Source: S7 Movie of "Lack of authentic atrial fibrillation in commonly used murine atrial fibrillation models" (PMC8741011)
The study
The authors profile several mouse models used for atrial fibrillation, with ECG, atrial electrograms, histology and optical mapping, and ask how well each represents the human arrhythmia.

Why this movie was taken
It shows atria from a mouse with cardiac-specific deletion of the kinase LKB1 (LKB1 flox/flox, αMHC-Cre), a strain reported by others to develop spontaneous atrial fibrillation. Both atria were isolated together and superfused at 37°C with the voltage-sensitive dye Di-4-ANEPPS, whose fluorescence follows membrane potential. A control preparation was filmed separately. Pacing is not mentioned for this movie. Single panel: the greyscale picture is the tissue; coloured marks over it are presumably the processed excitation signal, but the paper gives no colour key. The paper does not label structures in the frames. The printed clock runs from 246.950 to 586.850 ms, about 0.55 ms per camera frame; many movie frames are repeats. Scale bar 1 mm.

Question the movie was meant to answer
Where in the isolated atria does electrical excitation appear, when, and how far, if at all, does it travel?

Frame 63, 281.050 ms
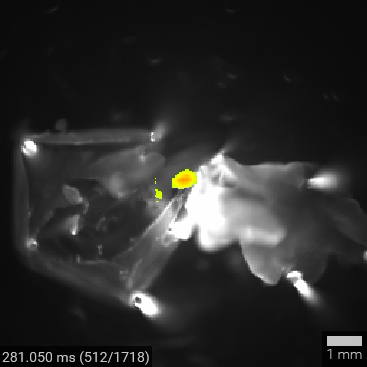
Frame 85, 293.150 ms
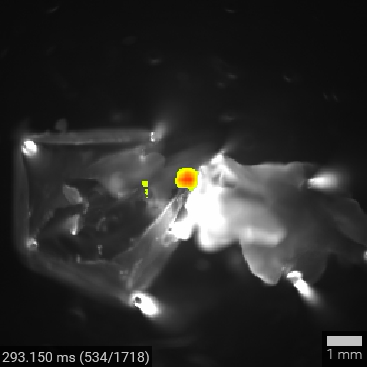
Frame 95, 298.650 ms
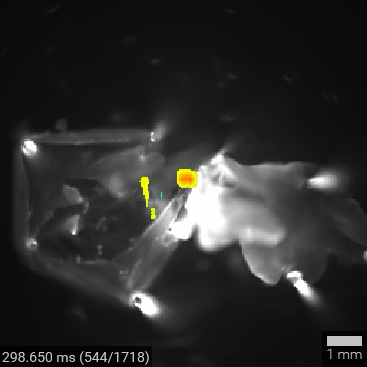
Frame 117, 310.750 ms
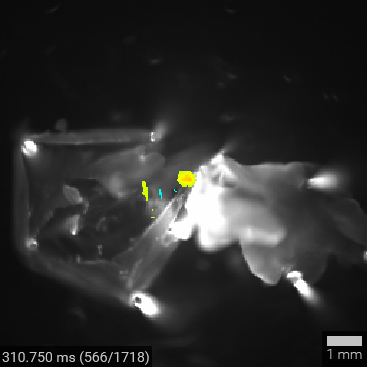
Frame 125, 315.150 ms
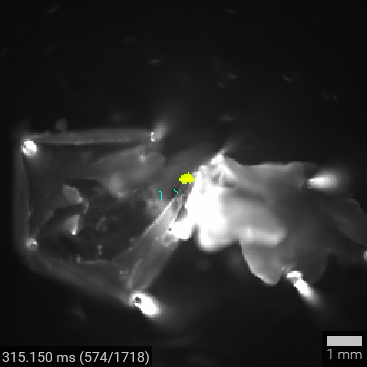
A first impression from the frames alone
Recurring depolarisation stays in a patch under 1 mm, with no detectable exit. Seen: on all three beats one patch rises within about 4-6 ms, reaches about 0.85 mm and fades in place, while the opposite sheet and most muscle between the two sites never cross threshold. Established: well-coupled mouse atrium would be crossed within about 20 ms, and the control spread in about 16 ms. Inference: this may be exit block from a nodal or ectopic focus after LKB1 loss (poor coupling, fibrosis or low sodium current). It may instead be the only visible part of a wider activation hidden by saturation, weak dye signal or thresholding. The patch borders the saturated mass, so it could be clipped there.

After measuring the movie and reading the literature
Heartbeat signal trapped near the atrial pacemaker
In atria from a mouse lacking LKB1 in the heart, the displayed electrical signal recurs around the pacemaker region and does not reach most of the atrium, which is the source paper's own headline result; a sister movie of the same tissue shows that the lit area can be longer than the "under 1 mm" patch.

What cannot be tested comes first. The S7 movie holds one frozen grey picture with a thresholded overlay, so silence outside the marks is not proved, and no stain or electrode record exists for this tissue, so cause is untested.

Within that limit the first reader's observation is correct. On 3 of 3 beats, 136-138 ms apart, a patch beside the bright central mass fills in about 3 ms, reaches 0.47-0.50 mm2 (about 0.8 mm across) and fades in place. Nothing is marked on the left-atrial side in the frames decoded. The control colours both atria, with 53% of tissue-bright pixels lit at peak against 1.5%. A second curved site lights 12 ms later on every beat, so the event is not one island.

The same preparation appears in S8, filmed while the appendage is stimulated (background correlation 0.98). There 3 of 3 beats light a connected strip of about 2.5 mm, starting in its lower and middle part and reaching the patch area about 3-4 ms later. It covers 86-91% of the S7 patch pixels. So "under 1 mm" is the S7 display's size, not a reliable size of excitable tissue. One result cuts against joining the two movies neatly: S7's left site is late, yet the overlapping pixels are early in S8, and fewer than half are covered. That left site may be separate, late or movement.

Confinement itself holds in 3 of 3 other knockout movies opened, from about two preparations. The intact-heart movies show a spot firing alone between ventricular beats. Confinement is absent in the one control opened.

S8 also contains a large appendage signal recurring at about 125 ms, not locked to the node at about 129 ms. It could be a local paced response, but a smaller mark precedes each surge, and movement or stimulus effects are not excluded.

The paper reports the main finding in its abstract, Results and S7 legend, and Fig 5D maps both sites. It suggests SCN5A and CX40 loss as contributors, with fibrosis shown. Sino-atrial exit block is already described in Scn5a+/- mice (PMC3390692).

Verdict: the display is real, exit block is the likely reading for this preparation, its size is partly a threshold effect, and nothing of the main finding is new.

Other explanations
1. Wider activation hidden by weak signal, saturation or threshold: about 20-25% for most of the atrium. For: frozen background, clipping beside the patch, and S8 shows a longer strip than S7. Against: half of dim control tissue (grey 40-110) crosses threshold, and very dim appendage muscle in S8 is marked over 3.0-3.5 mm2. The converse counts too: half of dim control tissue stays unmarked.
2. Ectopic focus rather than node: about 10%. For: no marker stain. Against: place agrees with the authors' SAN label in Fig 5D.
3. Motion artefact: about 10% for the patch, higher for the S7 line. For: no uncoupler is mentioned in the isolated-atria passage; thin opposite-sign marks at edges; line appears 12 ms late. Against: the patch has a 2-3 ms rise, is broad, and appears in S8 too.
4. Noise or splice artefact: <2%. Three beats at steady intervals on a continuous clock.

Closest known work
PMC8741011 (source, opened): same movie, same conclusion, same proposed mechanism; nothing of the main finding is left as new. PMC3390692 (opened), nearest other: review of Scn5a+/- mice with slowed sino-atrial conduction and sino-atrial exit block in isolated hearts and SAN-atrial preparations; same kind of block, but heterozygous and partial, no LKB1. PMC4325882 (opened): review linking nodal fibrosis to source-sink mismatch and exit block; other species and cause. PMC9089788 (abstract only): atrial AMPK deletion lowers connexins and channels and gives AF; confined nodal signal not stated. PMC12734390 (abstract only): human atrial dilated cardiomyopathy progressing to standstill. The original LKB1-knockout AF papers were not found in my searches.

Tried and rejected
Looked for raw fluorescence in the grey picture: none. Tested whether bright tissue is masked: not fully. Tested patch travel in S7: RMS about 1 px. Tested whether the S8 appendage surge follows the node: lag drifts, rejected as conducted exit. Tested whether the S7 line and patch keep the same order in S8: they do not, so the simple one-strip account was narrowed. First draft said about 7 ms transit and 'exactly' the patch; measured values are about 3-4 ms and 86-91% overlap. One S8 strip has small marks about 7 ms before its main onset (beat 3, 531.3 ms, about 60 px), treated as noise. Earlier draft gave S4 as trace-only; the spot was then seen.

